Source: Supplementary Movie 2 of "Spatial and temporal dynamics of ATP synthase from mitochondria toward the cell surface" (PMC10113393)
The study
The authors use proteomics, gene expression analysis and live and super-resolution imaging in human lung cancer and neuroblastoma cell lines to ask how ATP synthase, normally a mitochondrial inner-membrane complex, comes to be detected on the cell surface.

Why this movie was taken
It is one of several fields (field 2) following ATP synthase in untreated live A549 lung cancer cells by confocal microscopy (63x, 2x zoom). Cells express the ATP synthase beta subunit fused to photoactivatable GFP (ATP5B-paGFP, green), switched on with 405 nm light so that the same activated pool can be followed. Red is CellMask, a plasma membrane dye; yellow is green and red overlap. Single merged panel. A white arrowhead, added by the authors, is present in the first frame; its meaning is not stated for the movie. Methods give one image every 0.4 s for 15 min, but no clock or scale bar is visible in the frames supplied, and the time span of this clip is not stated.

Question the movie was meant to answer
Does the labelled ATP synthase subunit change position over time, and how does its position relate to the plasma membrane?

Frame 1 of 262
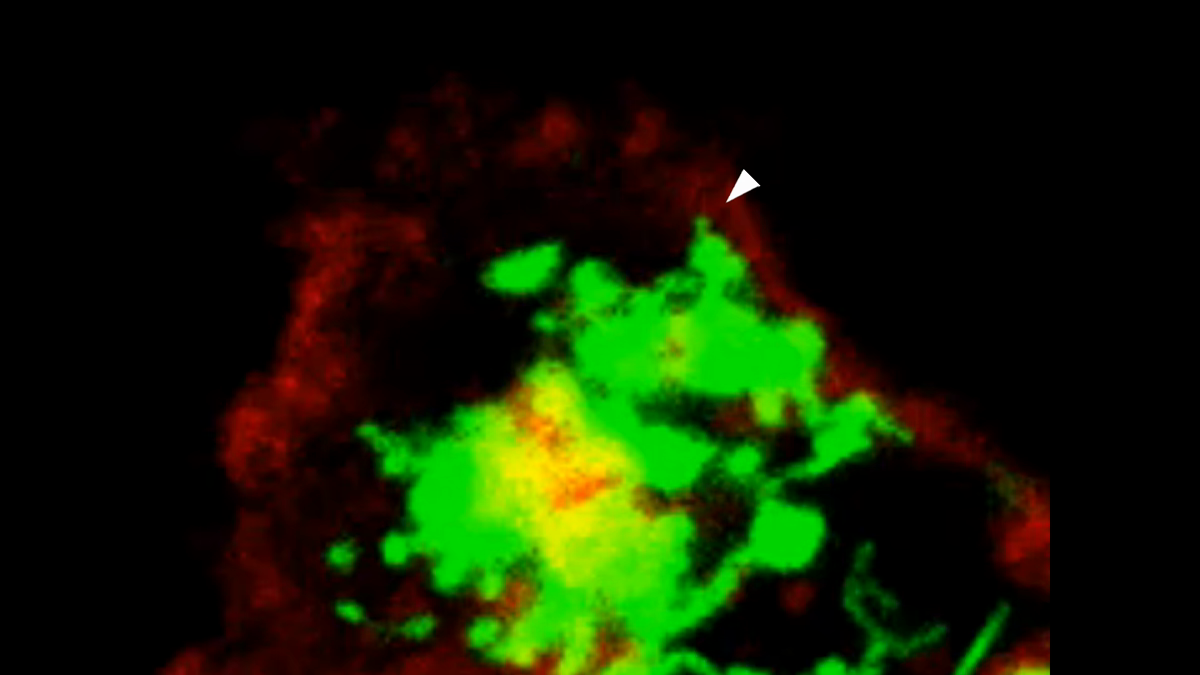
This is a living A549 cell whose mitochondria carry ATP5B-paGFP, the catalytic beta subunit of ATP synthase. The subunit is normally made in the cytosol, imported into mitochondria and assembled into the F1 head on the inner membrane, where proton flow drives ATP production. Mitochondria, in turn, are known to travel along microtubules using kinesin and dynein, and to fuse and divide. Because only photoactivated molecules fluoresce, the movie can ask whether an existing pool of subunit moves toward the plasma membrane, and whether it travels inside mitochondria.

At the start, most labelled subunit sits deep in the cell in a crowded mass, probably clustered mitochondria too bright to separate. Rounded bodies lie around it and thin tubules run toward one side, shapes that fit fragmented and elongated mitochondria. On the arrowed flank, a lobe of the mass tapers to a tip just inside the CellMask-stained edge, and a neighbouring branch also reaches that edge. This shows closeness, not insertion into the membrane. The strongest overlap with CellMask is instead within the central mass, away from the visible edge; there the dye probably marks internalised membrane, or cell surface above or below the focal plane, so overlap alone cannot identify surface ATP synthase.

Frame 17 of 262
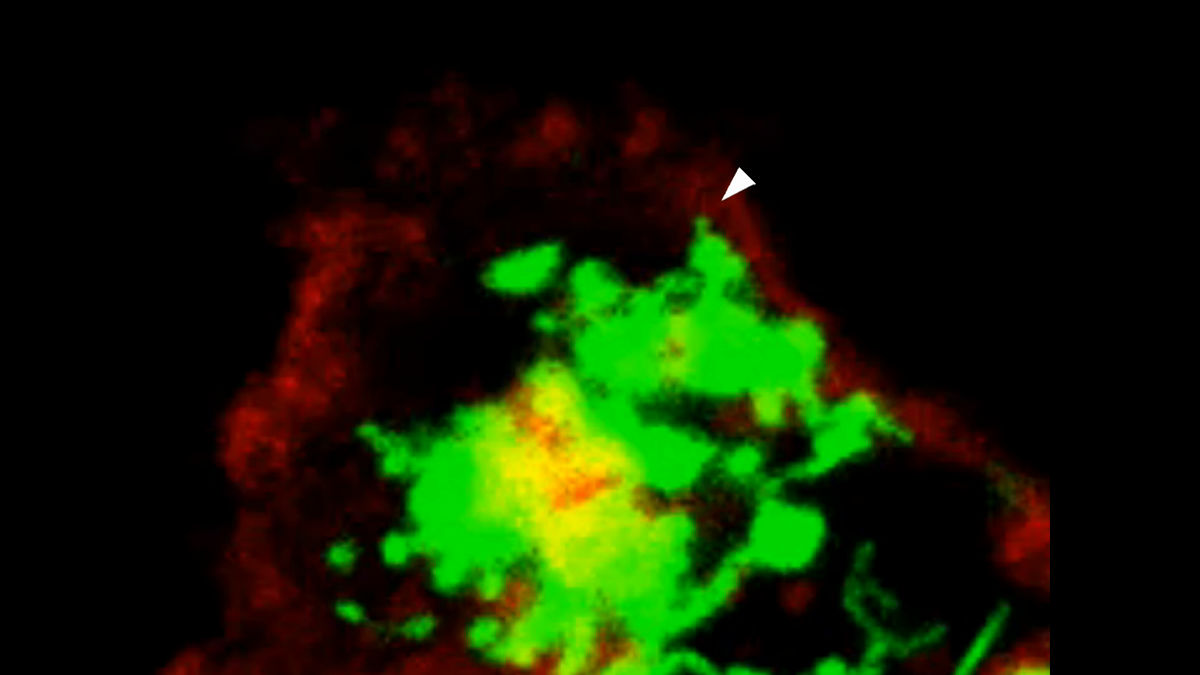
The labelled ATP synthase pool shows no change in this interval. The tapered lobe keeps the same tip just inside the CellMask-stained edge, the neighbouring branch still reaches that edge, and the outlying mitochondria-like bodies and thin tubules keep their shapes and positions. Only the authors' arrowhead shifts slightly, so its movement is not transport of the subunit.

This stillness says little about how mobile the mitochondria are. Even the fine grain of both signals appears unchanged, whereas successive exposures of a living cell would normally differ in noise and in small organelle movements. The opening image is therefore probably being held while the arrowhead is animated over it, and little or no biological time may have passed. The interval neither supports nor argues against delivery of ATP5B to the plasma membrane; it gives a starting position for the lobe near the arrowhead, against which later movement can be judged.

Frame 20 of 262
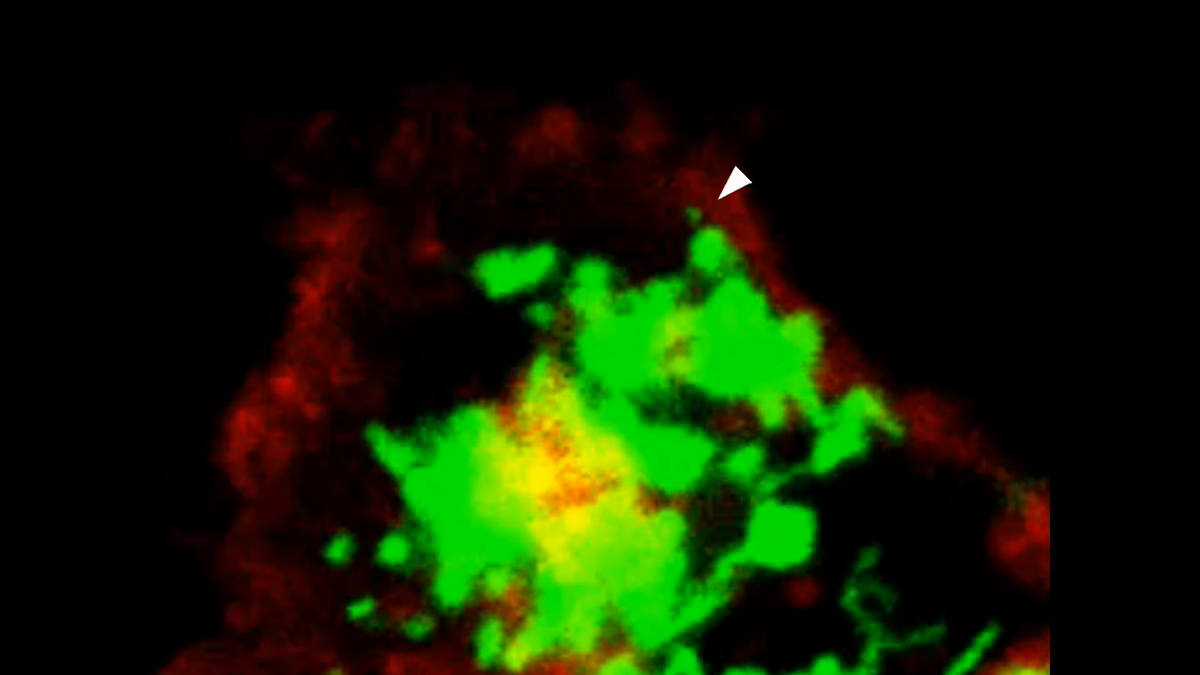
The labelled mitochondria are now rearranging, and the tapered lobe near the arrowhead has changed most tellingly. Its narrow tip now appears as a small ATP5B-positive dot separated by a dark gap from a rounded lobe, which is itself joined to the main mass by a thinner neck. This could be fission at a mitochondrial end, known elsewhere to involve Drp1 constriction, or release of a small mitochondria-derived fragment. A thin bridge that is too dim or out of focus could look the same, so separation is not yet proven. The dot stays about where the tip was, just inside the CellMask-stained edge, so neither insertion into the membrane nor clear outward travel is shown.

Elsewhere, small bodies and branches shift in different directions, which suggests organelle movement or reshaping beyond any whole-field drift. The abrupt change across the field supports the earlier reading that the opening image was held. CellMask-positive material in the central mass also reshapes, as internal membranes would.

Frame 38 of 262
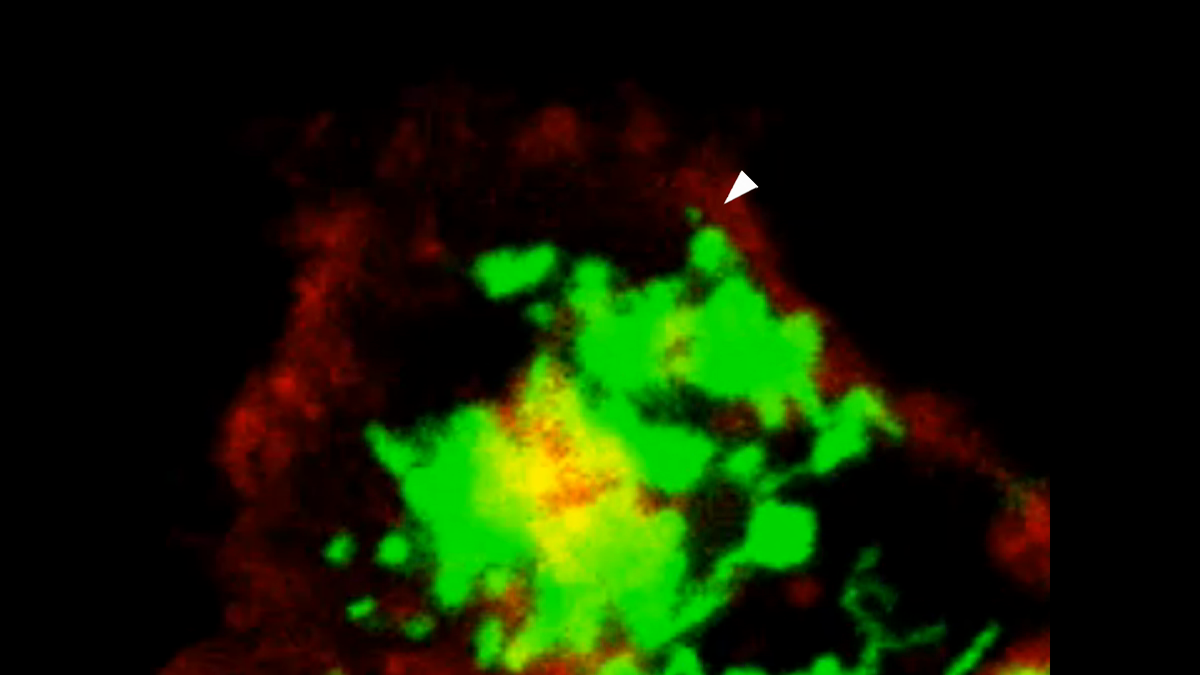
The labelled ATP synthase pool shows no further change. The small ATP5B-positive dot stays just inside the CellMask-stained edge, the same dark gap separates it from the rounded lobe, and the mitochondria-like bodies, tubules and central membrane-dye signal keep their shapes. Only the authors' arrowhead wobbles beside the dot, suggesting that they are following this fragment.

Because the fine grain of both signals is also unchanged, this is probably a second held image, and the clip seems to step between separate time points. The dot's persistence here is therefore not independent evidence that it has detached or become anchored at the membrane. It also qualifies the previous note: the apparent suddenness of the rearrangement may come from skipped time, so neither the speed of the possible fission nor the route of the fragment can be read from it. The next real change in the dot, either rejoining the lobe or moving toward the edge, would be more informative.

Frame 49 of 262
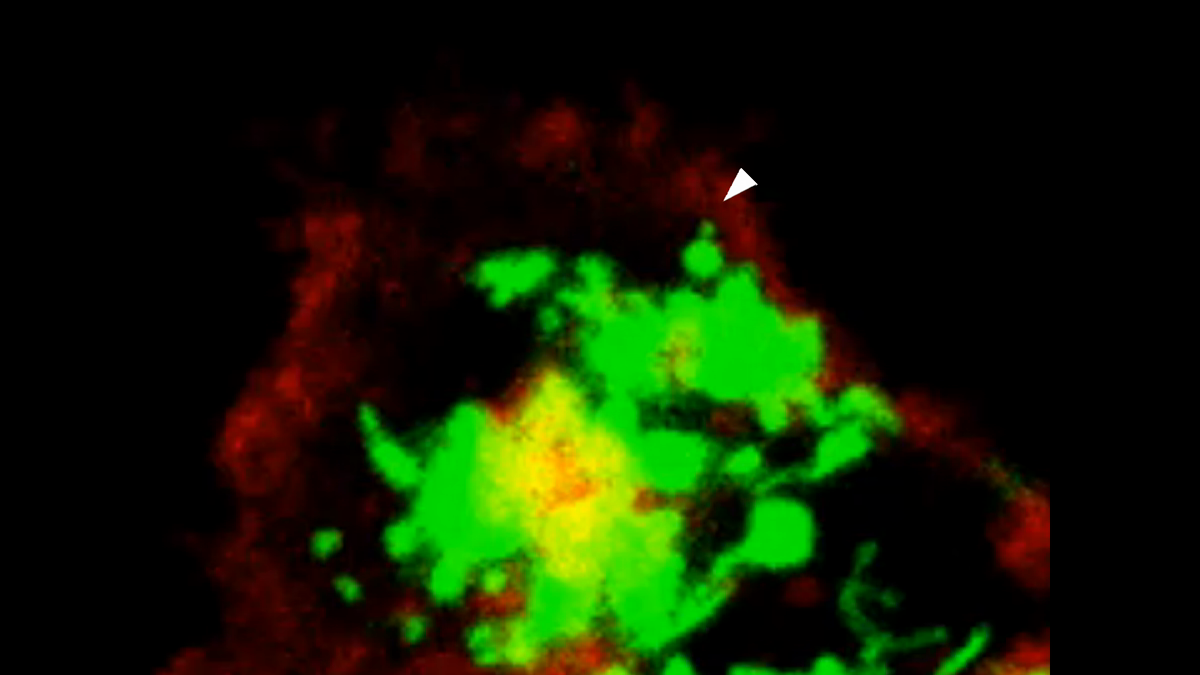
The labelled mitochondria have reorganised again, and the lobe near the arrowhead now looks like a rounded body with a dim notch opening beneath it, where the neck had been. It is not cut off: on the side facing the flank, dimmer ATP5B signal, a little over half as bright as the body, still runs from it into the main mass. The neck has thinned or moved sideways, as before a fission, but scission is not shown. The small ATP5B-positive dot, or one like it, now touches this body as a bud. This weakens the earlier idea of a released fragment: the dot may have stayed tethered, or it may have rejoined. The bud's tip lies slightly deeper in the cell than the dot did, so outward delivery is not shown.

On the opposite side, a tubule now stands out as a slender, curved process, a small body meets the mass, and two outlying bodies lie nearer the cell edge. These mixed directions suggest individual organelle movement and remodelling. Everything changed in one step and then held, so rates remain unknown. ATP5B still appears within mitochondria-like bodies, without clear peripheral insertion.

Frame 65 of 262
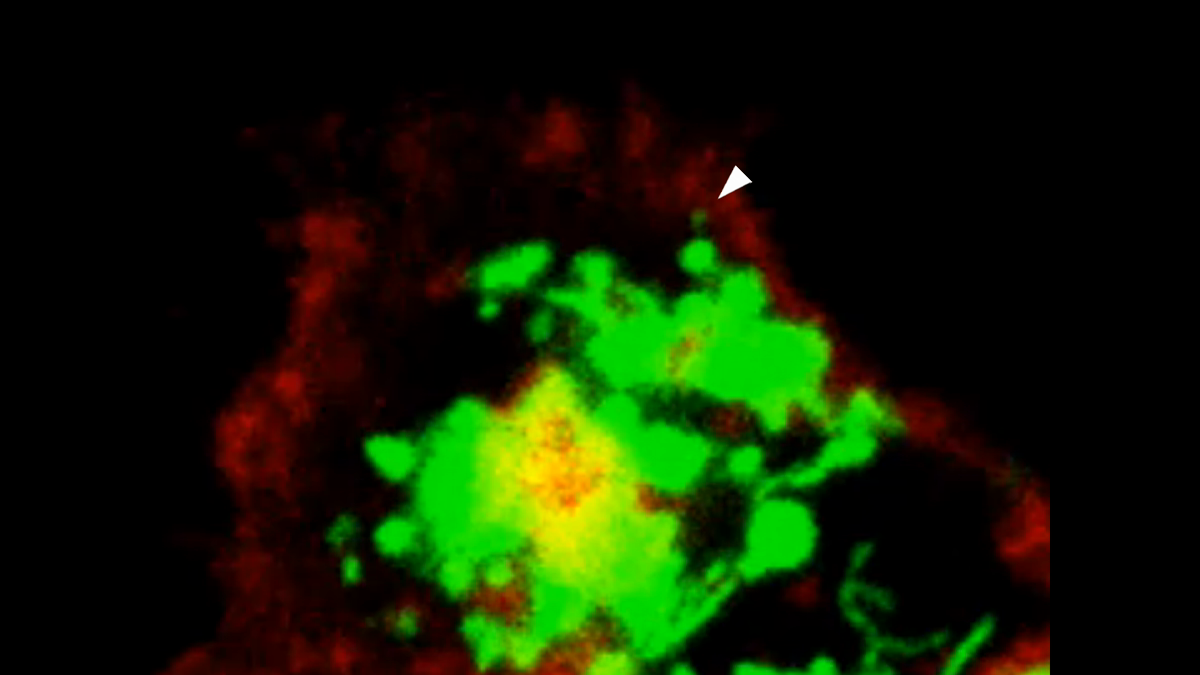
The labelled mitochondria-like bodies have remodelled again, and the ATP5B-positive bud near the arrowhead has drawn away from its rounded neighbour. It is now a much dimmer dot, set off by a faint gap and slightly closer to the cell's leading edge. The neighbouring body stays bright, so general bleaching does not explain the fading. The dot has probably moved partly out of the focal plane, or carries less labelled subunit. Its repeated contact and separation fit a tethered tip or brief contacts better than one clean release, and it has not clearly merged with the membrane. The rounded body itself is still joined to the main mass by the same dimmer bridge on its flank side, no fainter than before, so fission there is not progressing in this step.

On the opposite side, the slender process has become a compact body with a gap at its base, probably by retraction and detachment. A small body now lies free beneath the upper cluster, where the cluster had a short downward lobe in the previous image, so it may be a fragment pinched from that lobe, or one entering focus. The change again came as a single step, so its speed remains unknown.

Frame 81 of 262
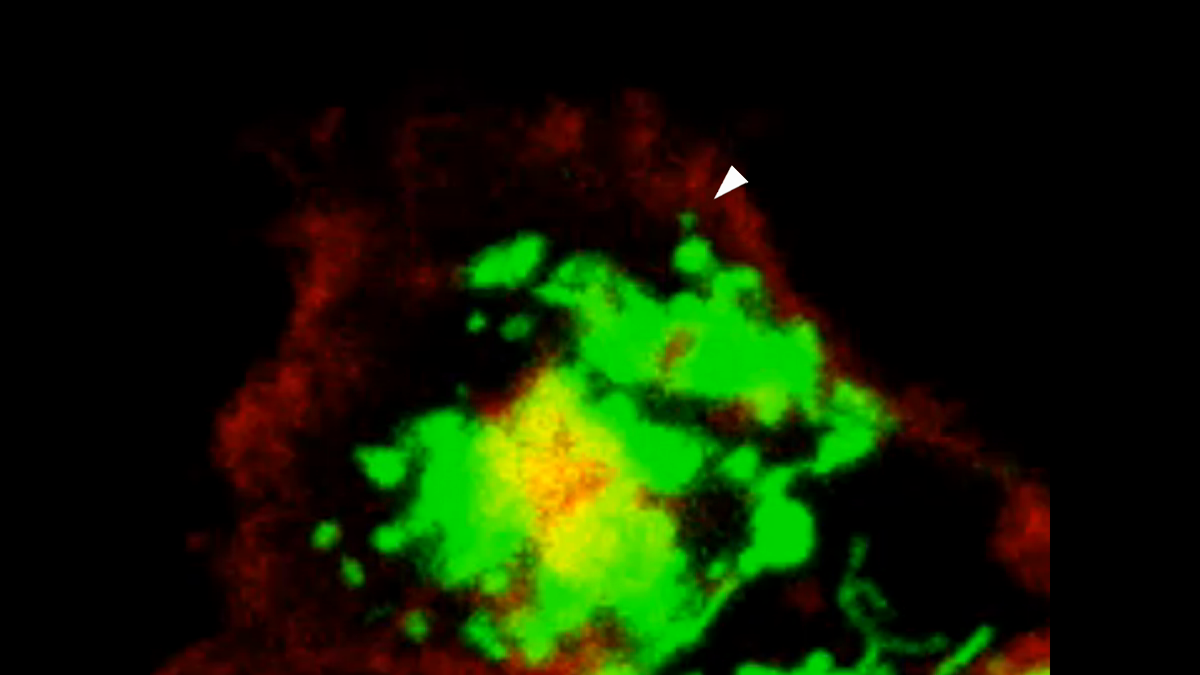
The labelled mitochondria continue to remodel, and the ATP5B-positive dot near the arrowhead has regained brightness. A passing loss of focus therefore now explains its earlier dimming better than a lasting loss of subunit. The dot sits slightly farther from the CellMask-stained flank, and still close to its rounded neighbour. That fits a tethered or hovering fragment better than steady delivery to the membrane.

Across the cell, the large rounded body now joins the peripheral branch through a short neck, where a gap lay before. This may be mitochondrial fusion, which elsewhere requires mitofusins and OPA1, but contact or overlap in depth could look the same without mixing of contents. Two small bodies beneath the upper cluster stand farther from their larger neighbours, and an outlying body on the opposite side has moved toward the cell edge and brightened. The thin tubules scarcely move, so these differences are not simple whole-field drift. Again the change came in one step, leaving rates unknown, and no labelled body clearly merges with the peripheral membrane.

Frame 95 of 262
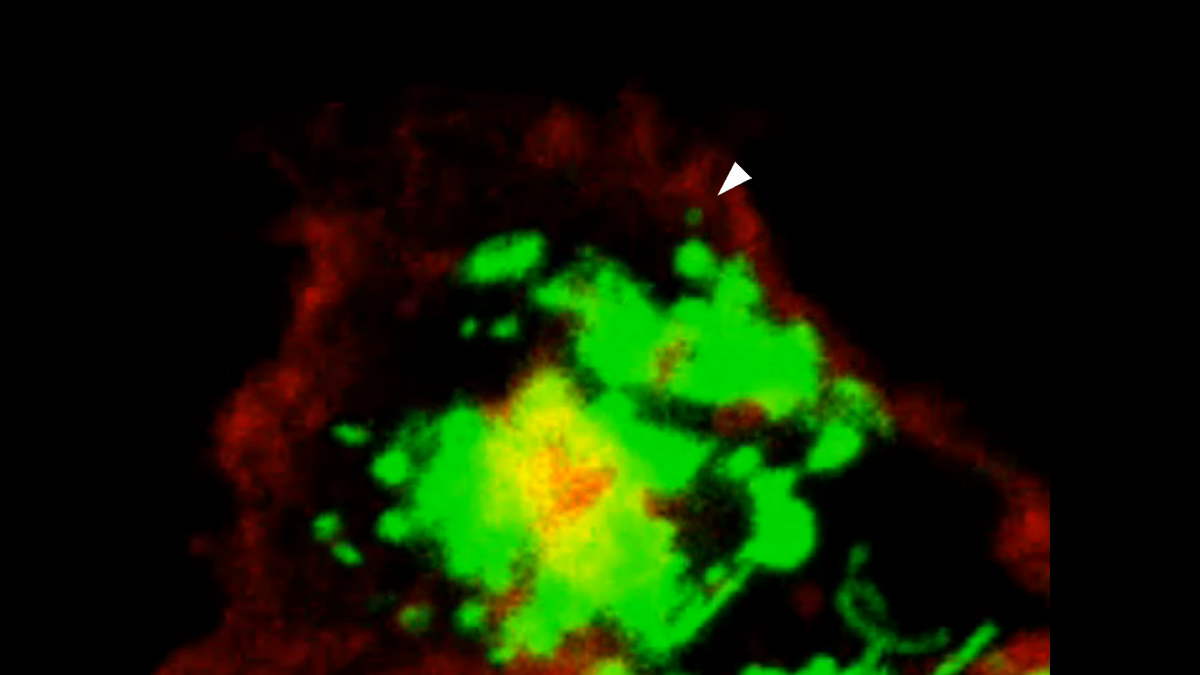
The labelled mitochondria are separating again at several sites, so the neck between the large rounded body and the peripheral branch now looks like brief contact or overlap in depth. A dark gap has reopened there, which weakens the fusion reading in my last note, although fusion followed by fission within skipped time cannot be excluded.

On the opposite flank, a body that had a pointed projection is now rounded, and a small ATP5B-positive body lies beyond it, toward the cell edge. The projection may have pinched off by fission, but a fragment rising into focus would look similar. Below the main mass, an elongated lobe has likewise become a separate round body.

The dot near the arrowhead has dimmed and drawn away from its neighbour again, slightly toward the CellMask-stained edge. This time the signal between them falls almost to background, about a sixth of the dot's brightness compared with two-fifths in the previous image. This is the first image in which the two look properly apart. The dot could still return, as it did before, or keep a link below detection, so steady export is not shown, nor any clear merging with the membrane.

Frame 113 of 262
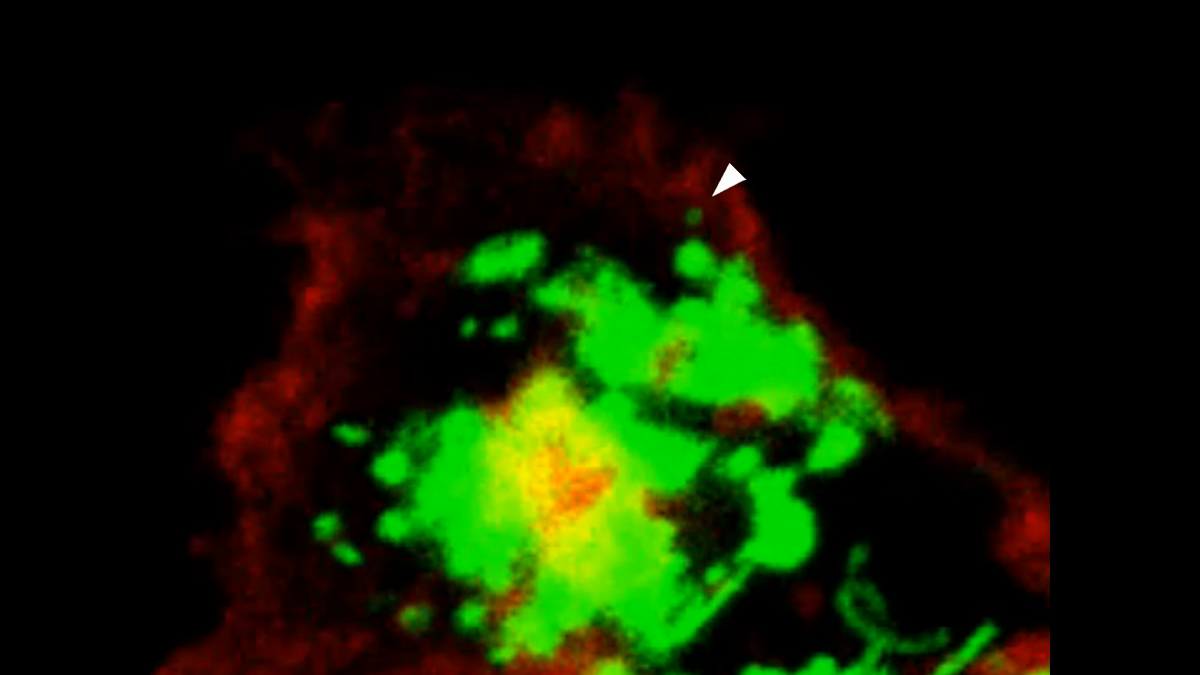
The labelled ATP synthase pool shows no change over this interval. The dim ATP5B-positive dot remains separate from its rounded neighbour and just inside the CellMask-stained edge, while the gaps elsewhere between mitochondria-like bodies stay open. Only the authors' arrowhead moves, ending closer to the dot.

The fine grain of both signals is again preserved, so this is probably another held time point rather than a pause in mitochondrial movement. The dot's unchanged position therefore cannot show that it is docked at the membrane, and the persistent gaps do not add independent evidence for fission. A small separate body that approaches and leaves its neighbour is the best reading of the dot so far, with a tether too faint to detect not excluded, but it rests on the earlier steps alone. Delivery of ATP5B to the plasma membrane is neither supported nor excluded here.

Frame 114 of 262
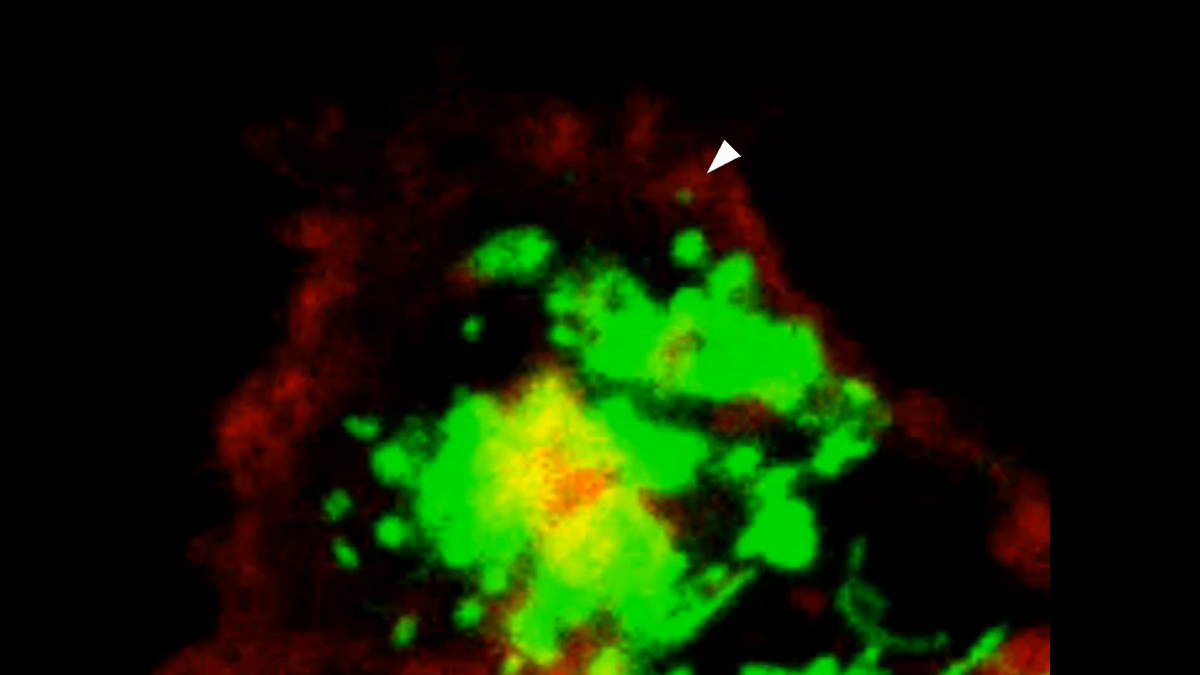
The labelled ATP synthase pool steps forward again, and the ATP5B-positive dot near the arrowhead moves outward into the CellMask-stained peripheral zone, where it shows slight mixed signal. Its rounded neighbour also shifts outward, but less, so the gap between them widens and drift alone does not explain the dot's advance. The space between them is now at background. This favours a separate, mitochondria-derived fragment moving toward the periphery over a tethered tip. Carriage by a microtubule motor is plausible but untested. The dot is small and dim, and still inside the outer edge, so the overlap could be membrane above or below it; insertion is not shown.

Deeper in the cell, the upper cluster and central mass lose the contact that bridged them, through separation or a change in focus, and the dim bridge from the rounded neighbour to the main mass also thins. One of two small bodies beneath the detached upper body disappears while a lobe appears on the nearby cluster; it may have moved there, or left focus. A second, very faint dot near the leading edge becomes clearer. A weak spot was already detectable there in some earlier images, including the first, where it lay slightly farther out, so it is probably not a new arrival.

